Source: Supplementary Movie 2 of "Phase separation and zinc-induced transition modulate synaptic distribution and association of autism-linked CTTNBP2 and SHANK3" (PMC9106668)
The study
The authors study CTTNBP2, a neuron-specific, cytoskeleton-associated protein linked to autism. It has an N-terminal coiled-coil region and a long C-terminal region predicted to be intrinsically disordered. They examine its physical state and behaviour in cell lines, in cell lysates, as purified protein and in cultured neurons, and test the effects of zinc and of autism-linked mutations.

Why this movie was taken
It is part of the basic description of the protein in living cells. HEK293T cells, which do not make CTTNBP2 themselves, were transfected with CTTNBP2 fused to GFP. Green is the GFP-CTTNBP2 signal, so brighter green means more tagged protein; nothing else is labelled. It is a single panel of live fluorescence imaging, with no drug or zinc treatment mentioned. A companion movie shows a COS1 cell. Scale bar 2 µm (drawn vertically, top right). No clock is printed, and the frame interval and total duration are not clearly stated for this movie.

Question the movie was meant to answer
How is GFP-CTTNBP2 distributed in a living cell, and do the shape, position and number of its structures stay the same or change over time?

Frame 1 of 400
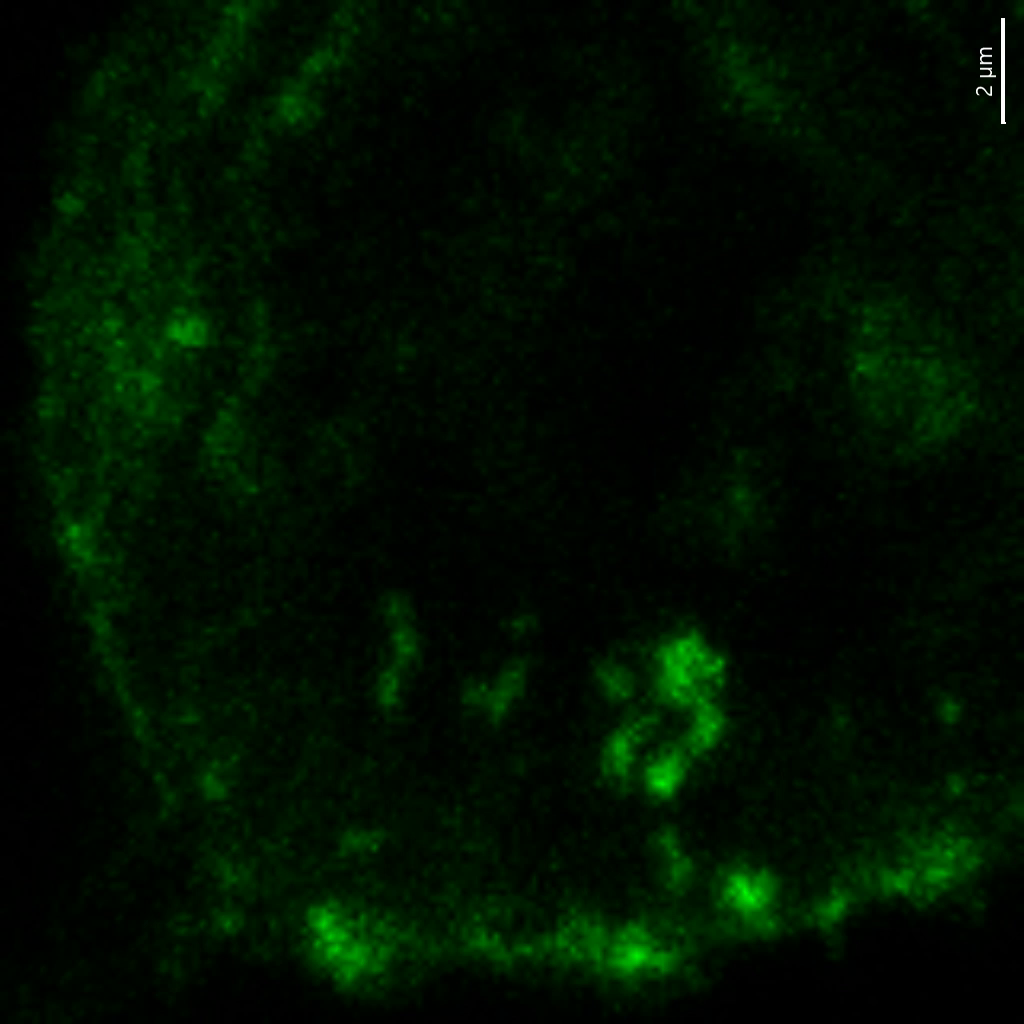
CTTNBP2 is a neuronal scaffold: in neurons it binds cortactin, an actin regulator concentrated in dendritic spines, and other work assigns self-association to its coiled-coil region, microtubule binding to its middle region and cortactin binding to its proline-rich C-terminal end (PMC7654188). Its long disordered region could add many weak contacts, so the protein might assemble into condensates. This HEK293T cell makes no CTTNBP2 of its own, so the GFP fusion reveals what the protein does without its neuronal setting, although overexpression may favour assembly.

Already the protein is unevenly distributed. Much of it gathers along the cell edge as a patchy band with denser clumps, probably where it meets cortical actin and cortactin, though neither is labelled. Deeper in the cytoplasm it forms separate bodies: short, bent rods up to about 2 µm long, small puncta, and a curled, partly open assembly about 3 µm long. Weaker, diffuse or streaky signal suggests a less concentrated pool, and the large dim interior probably includes the nucleus.

The irregular outlines differ from the round drops expected of a simple liquid, but they could reflect gel-like material, attachment to cytoskeleton or several bodies touching. One frame cannot separate these. The test is whether the bodies keep their shape and place, or move, fuse, split and exchange protein.

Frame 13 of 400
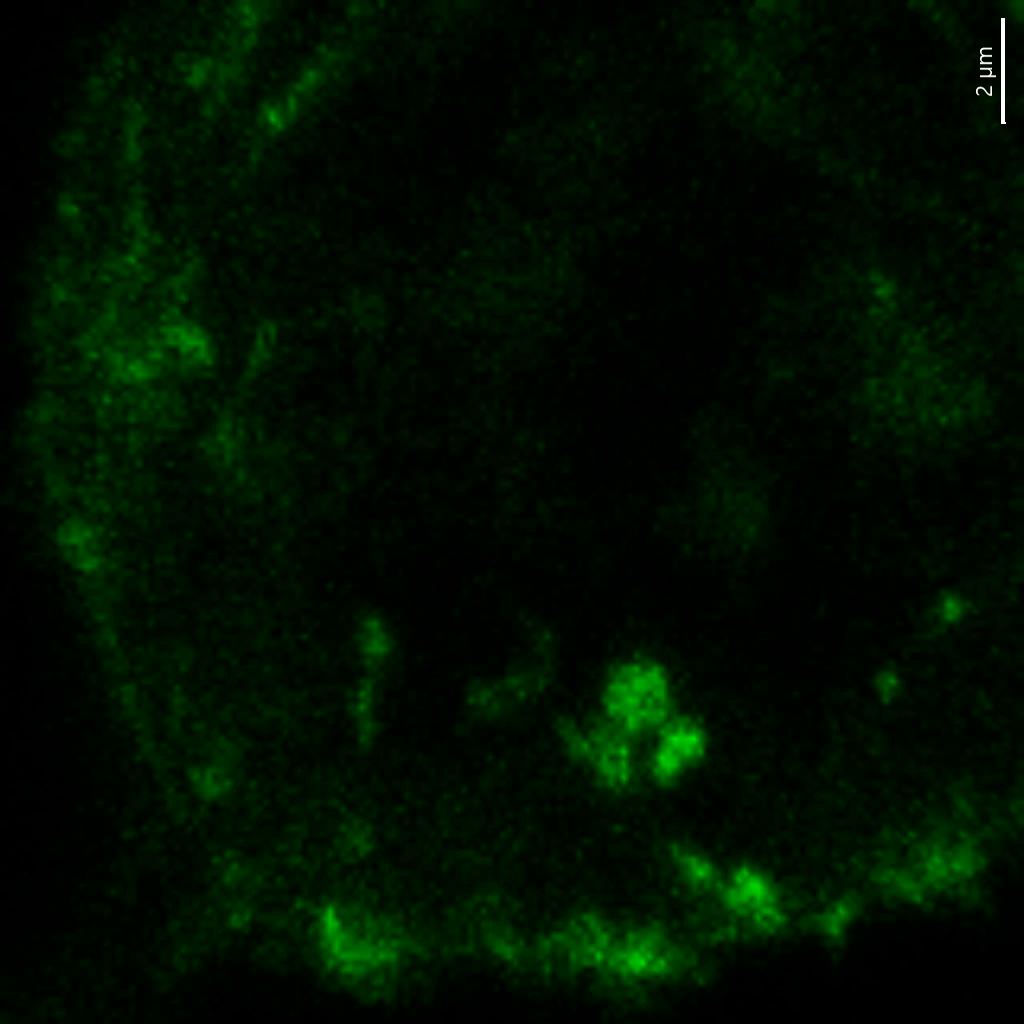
CTTNBP2 is remodelling its cytoplasmic bodies while its cortical pool stays largely anchored. The curled assembly keeps its open form at first, then folds inward over the last few frames: its largest lobe shifts about 1 µm, the two smaller lobes on the side facing the rod come together, and the central gap nearly closes. Because the lobes move relative to one another, this is not simply drift of the cell. They remain distinguishable and do not round into one drop, which suits sticky, gel-like bodies or bodies held by cytoskeleton; rotation through the focal plane could also contribute.

Smaller bodies are mobile too. One punctum travels inward by just over 1 µm, a second enters the view and follows a similar inward course, and a short body swings up against a cortical clump. Such steady paths suggest motor-driven transport or carriage on a moving filament or organelle, though neither is labelled. The rod shifts and straightens but stays elongated, probably because something supports it.

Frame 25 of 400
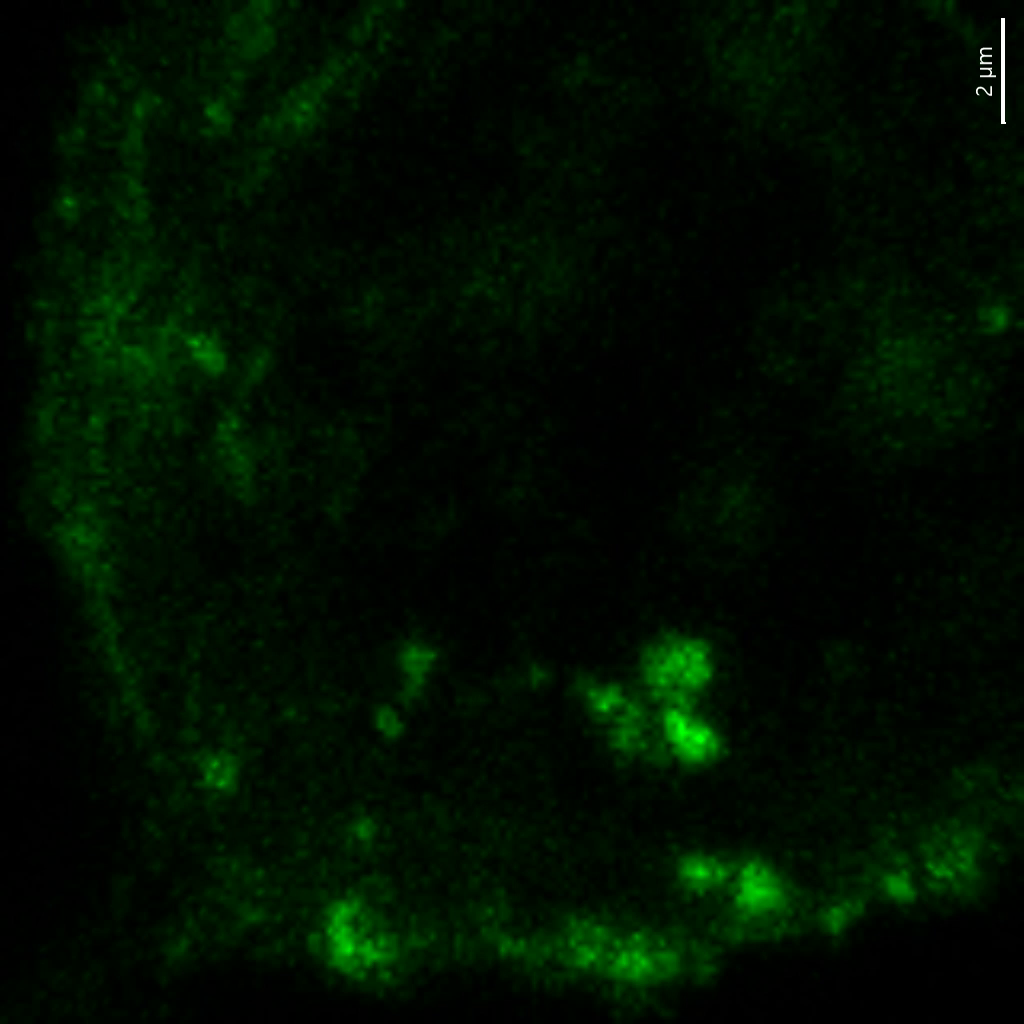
CTTNBP2 bodies are now splitting and changing partners without becoming round drops. The rod thins at its middle, then separates into a larger irregular body and a small punctum, with a clear gap by the end. This looks like fission, perhaps from pulling along a filament, although a connecting stretch that tilted out of focus would look the same. It also weakens my idea that something holds the rod rigid.

In the large assembly, the pair of lobes nearer the rod loosens from the largest lobe, while the opposite small lobe comes up against it. The lobes stay distinct, which suggests sticky, slowly relaxing contacts. The small body beside the cortical clump also becomes more compact without merging.

The punctum that had entered the view reverses and leaves, so the motion is not simply inward; its partner fades. This fits bidirectional, perhaps microtubule-based transport. A faint body beside the assembly also fades, through dispersal or loss of focus, while the cortical band persists.

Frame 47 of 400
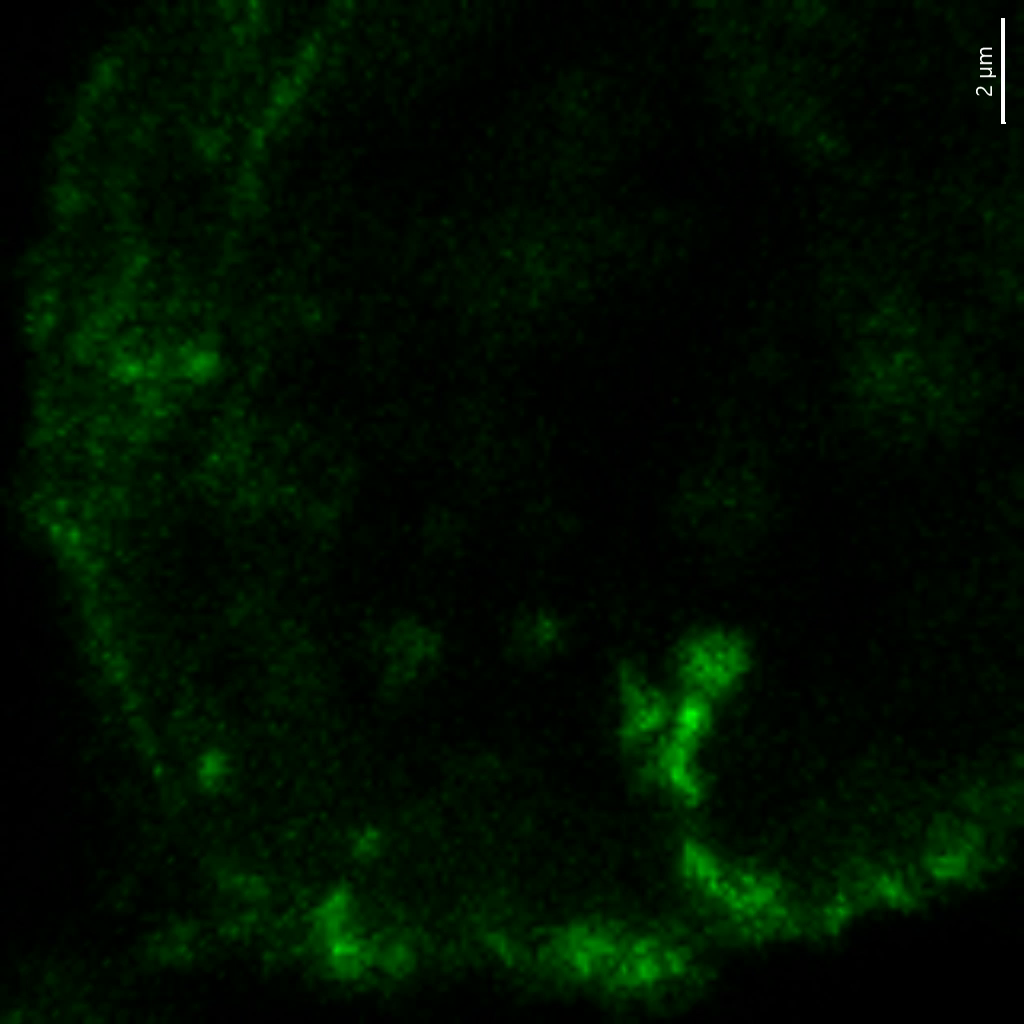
CTTNBP2 is now being drawn out rather than rounding up. In the large assembly, the compact bright lobe first extends a short tail, then a thin bridge links it to the largest lobe. In the last few frames it straightens into a strand almost 2 µm long, while the neighbouring lobe also lengthens. This suggests soft, cohesive material pulled along a filament or membrane, although an elongated body tilting into focus could contribute.

The small body beside the cortical clump joins it in a continuous ridge, whose tip points toward the strand. The gap between them roughly halves but does not close, so contact is not shown. Two puncta nearer the cell edge barely move, so mobility is local and some bodies are probably tethered.

The rod's remnants dim, with a faint link briefly reappearing between them, so I am less sure it truly split. The faint body beside the assembly returns, making loss of focus likelier than the dispersal I suggested.

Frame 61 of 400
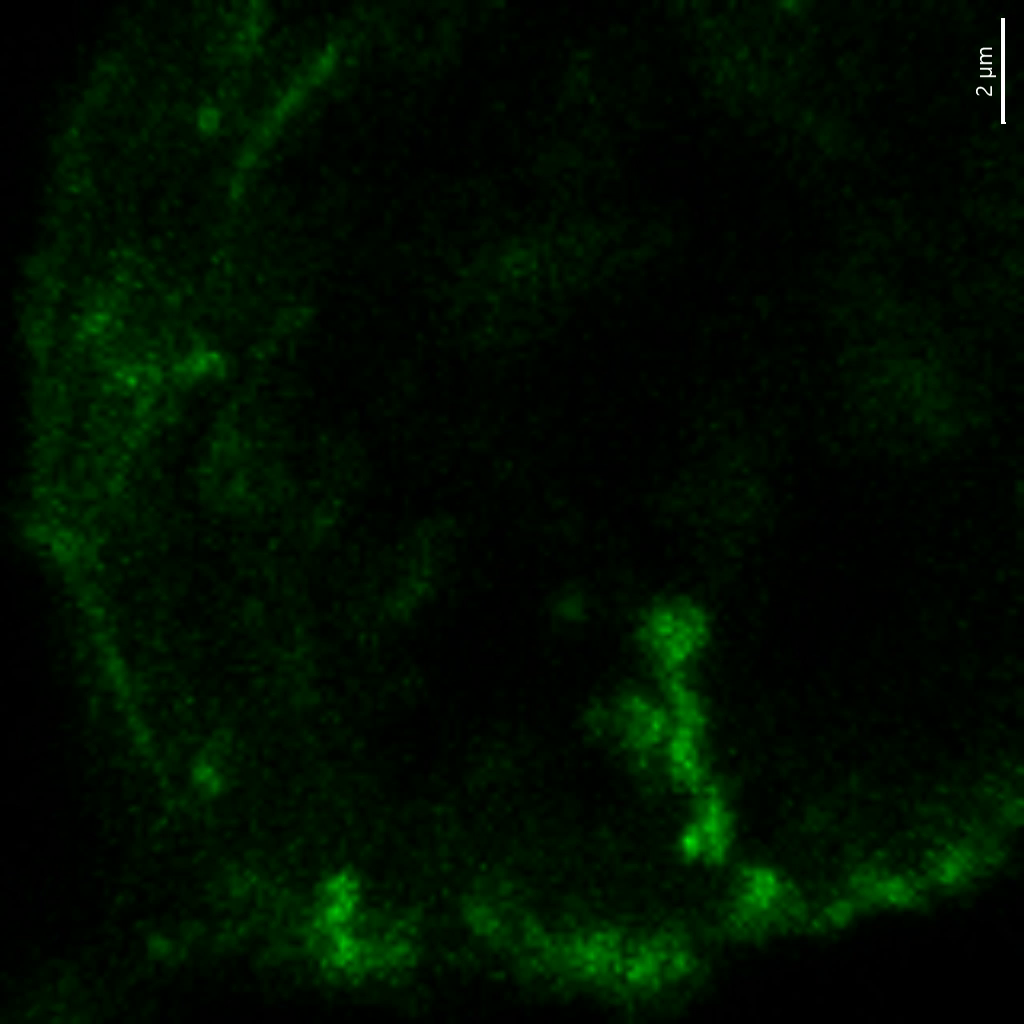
A small CTTNBP2 body is now handed from the cortical clump to the cytoplasmic assembly. The ridge tip, where the short body had earlier swung against the clump, first makes faint contact with the strand, then breaks from the clump as a separate small body. It is therefore probably that same body moving on, not protein drawn out of the cortical pool. It stays beneath the strand for a while and joins it over the last few frames, completing a beaded chain about 5 µm long. The clump left at the cortex becomes compact. Cohesive contacts probably form and break while the cytoskeleton or a membrane moves the pieces. The beads keep their outlines, so this is attachment without visible coalescence, and bodies overlapping in depth could mimic some of it.

One of the two edge puncta I called probably tethered reaches a neighbouring cortical clump, which then shows an upright tip that shortens slightly; the other stays put. The rod's remnants remain faint and apart, one stretched into a streak. Near the far cell edge, CTTNBP2 lies along a sharper, nearly straight line about 3 µm long, suggesting that some of it coats a filament or membrane.

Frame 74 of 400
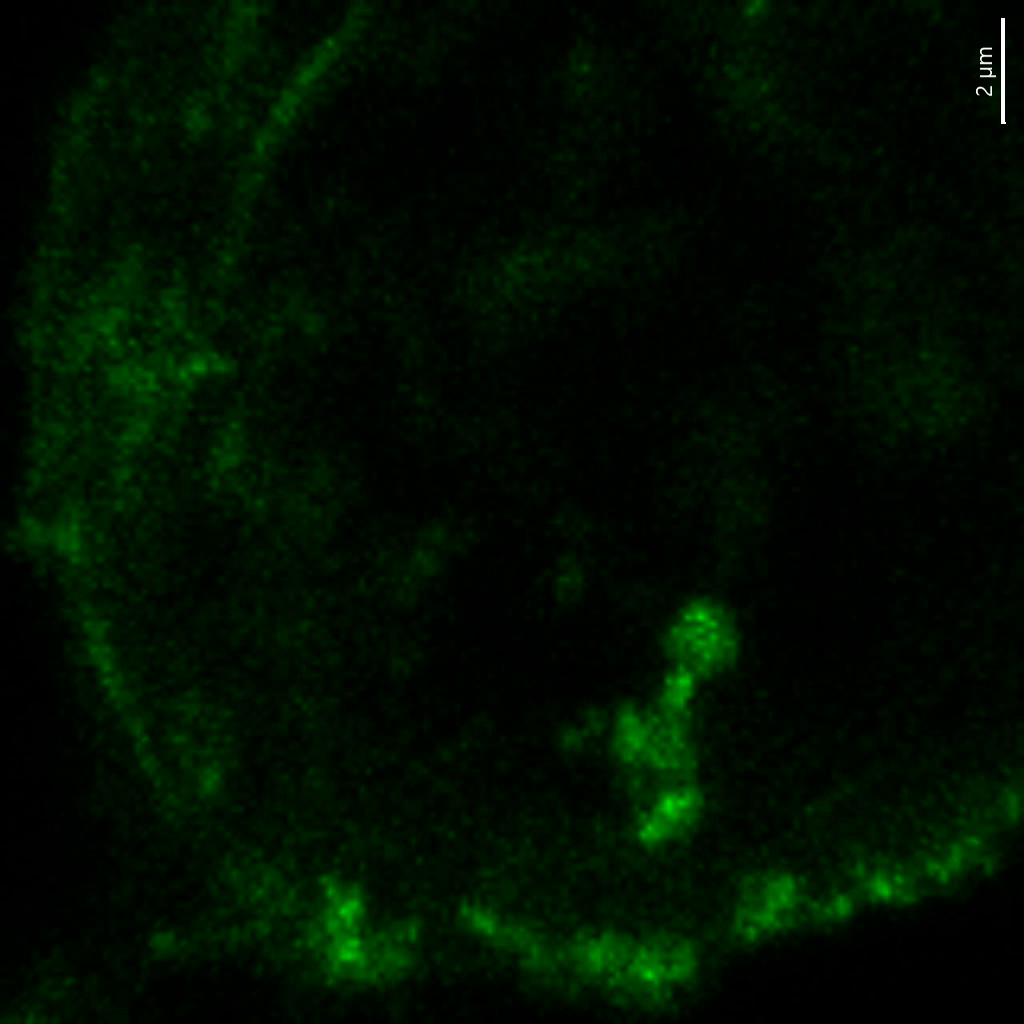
CTTNBP2 assemblies are reshuffling while staying loosely linked. The body that came from the cortex does not settle into the chain: its contact with the strand thins to a narrow gap and closes up again more than once, so the joining I reported was weaker than a fusion. It also moves about 0.7 µm away from its old cortical clump, swinging beneath the middle of the assembly, while the largest lobe shifts the other way and becomes rounder. The strand thickens and draws in with its side lobe, leaving a narrow neck to the largest lobe. Opposite shifts within one assembly suggest local pulling or pivoting rather than whole-cell drift, and the partial rounding hints at cohesive, slowly relaxing material, although tilt could contribute.

The line near the far edge now traces a smooth curve about 5 µm long. This supports CTTNBP2 decorating a filament, perhaps a microtubule, or a membrane fold; more of it probably entered focus. The cortical band stays in place, with only its clump spreading slightly along the edge.

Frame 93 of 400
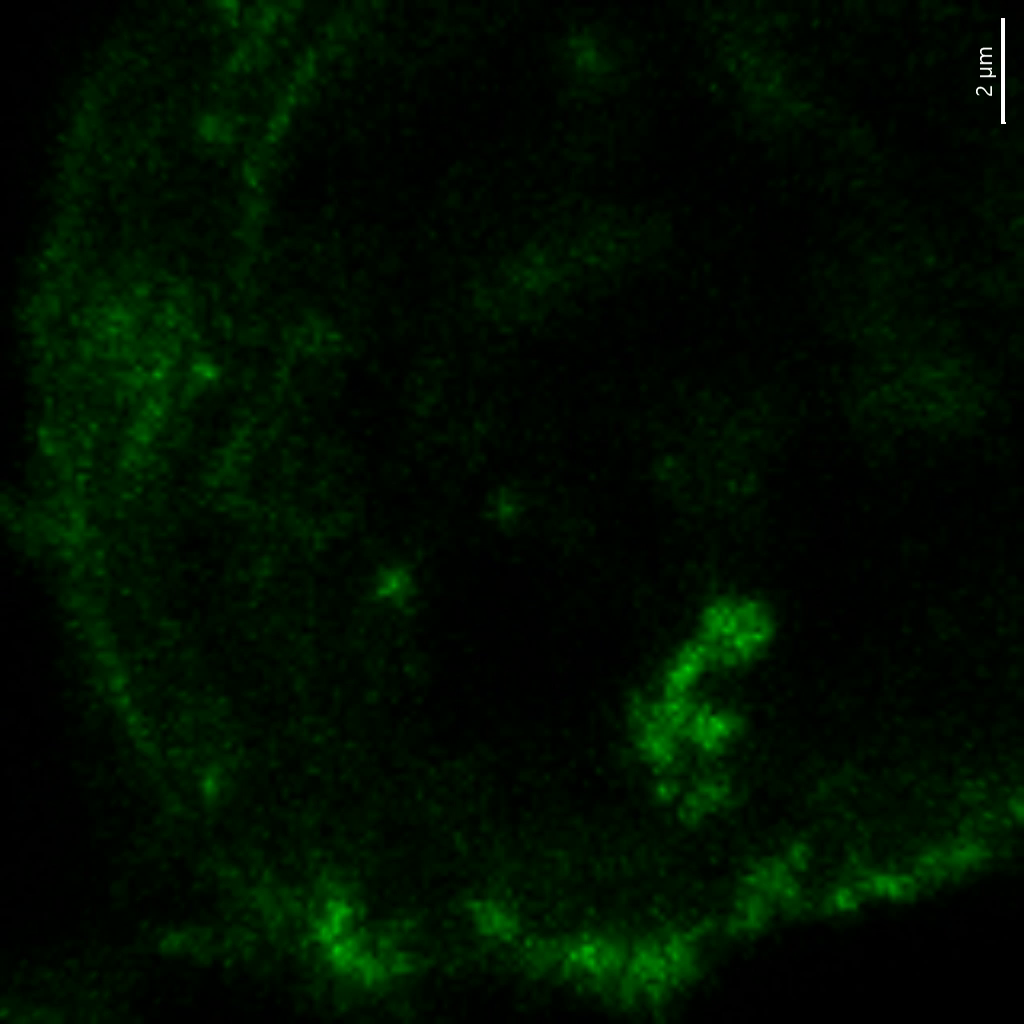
The CTTNBP2 assembly opens into a loop and then comes partly apart, so its bodies behave as soft, sticky pieces that rejoin in new arrangements. The body from the cortex swings under the middle of the chain and links to it as an arch around a gap. The arch then breaks up: its upper part stays as a side lobe, while its lower end dims and keeps only a weak link. Dimming could mean protein dispersing or the end tilting out of focus. Meanwhile the narrow neck to the largest lobe thickens into an arm, suggesting that these parts cohere even as others loosen, but they still do not merge into one drop.

Two small bodies, probably the rod's remnants, move independently, supporting a true split if that identity is right. One contracts from a streak into a compact punctum, shifting about 0.8 µm; the other travels nearly 2 µm along a bent path, away from the assembly. Local transport or tugging fits better than whole-cell drift, because the cortical band stays largely in place.

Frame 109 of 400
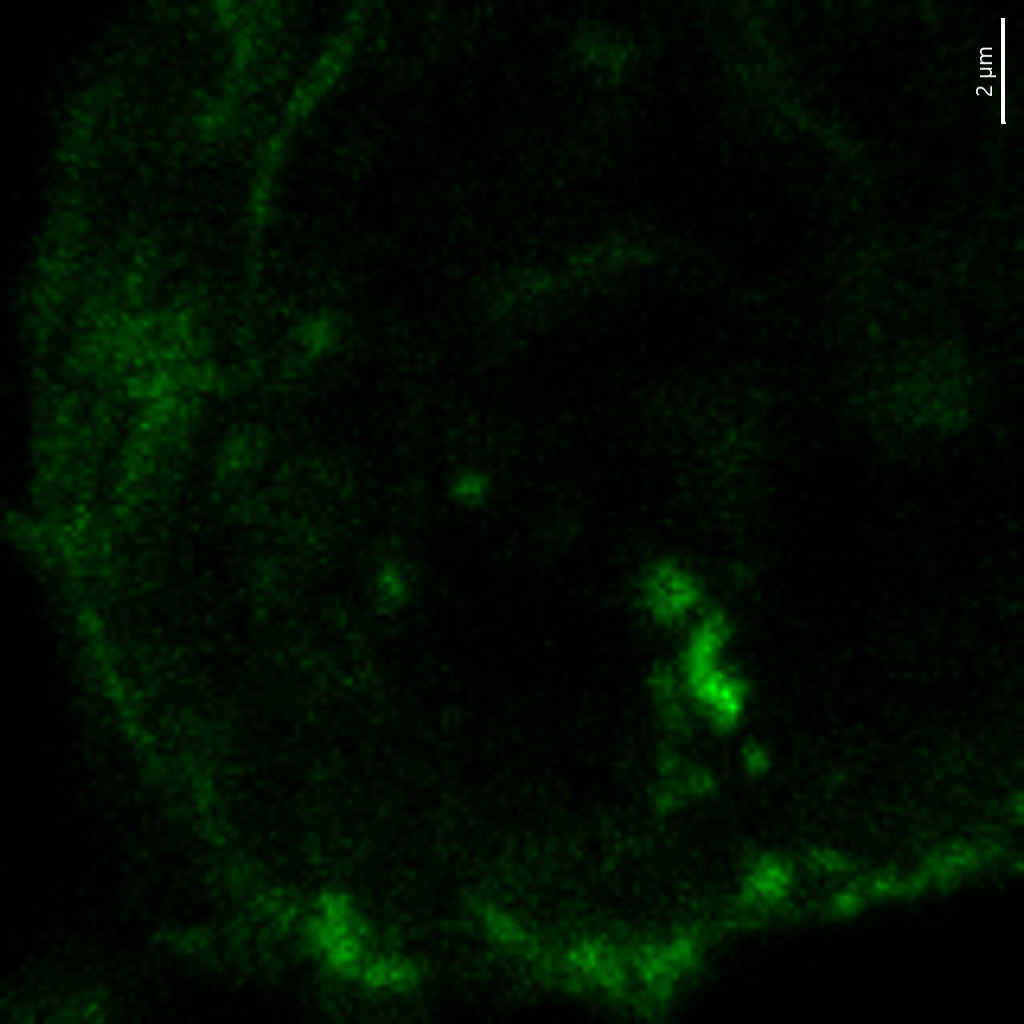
CTTNBP2's large assembly is pivoting and redistributing its material, with its links tightening in one place and loosening in another. The largest lobe swings about 1.4 µm across the top of the arm, so the assembly first straightens and then leans the other way. The arm and side lobe then draw together into a dense, bent strand, while the neck to the largest lobe narrows almost to a gap and the flank dims. The thickened neck I took for growing cohesion was therefore temporary. Probably the cytoskeleton pulls on soft, sticky bodies, although rotation through focus could explain some of the brightening and dimming.

A punctum appears just inside the cortical clump and travels over 1 µm to the assembly's side, stopping short of contact. It may have detached from the clump's tip, or just entered focus. The rod's presumed remnants differ: one moves about 0.7 µm while the other hardly shifts, suggesting local transport and tethering.

The curved line near the far edge and a fainter interior arc sharpen, consistent with CTTNBP2 along filaments or membrane.

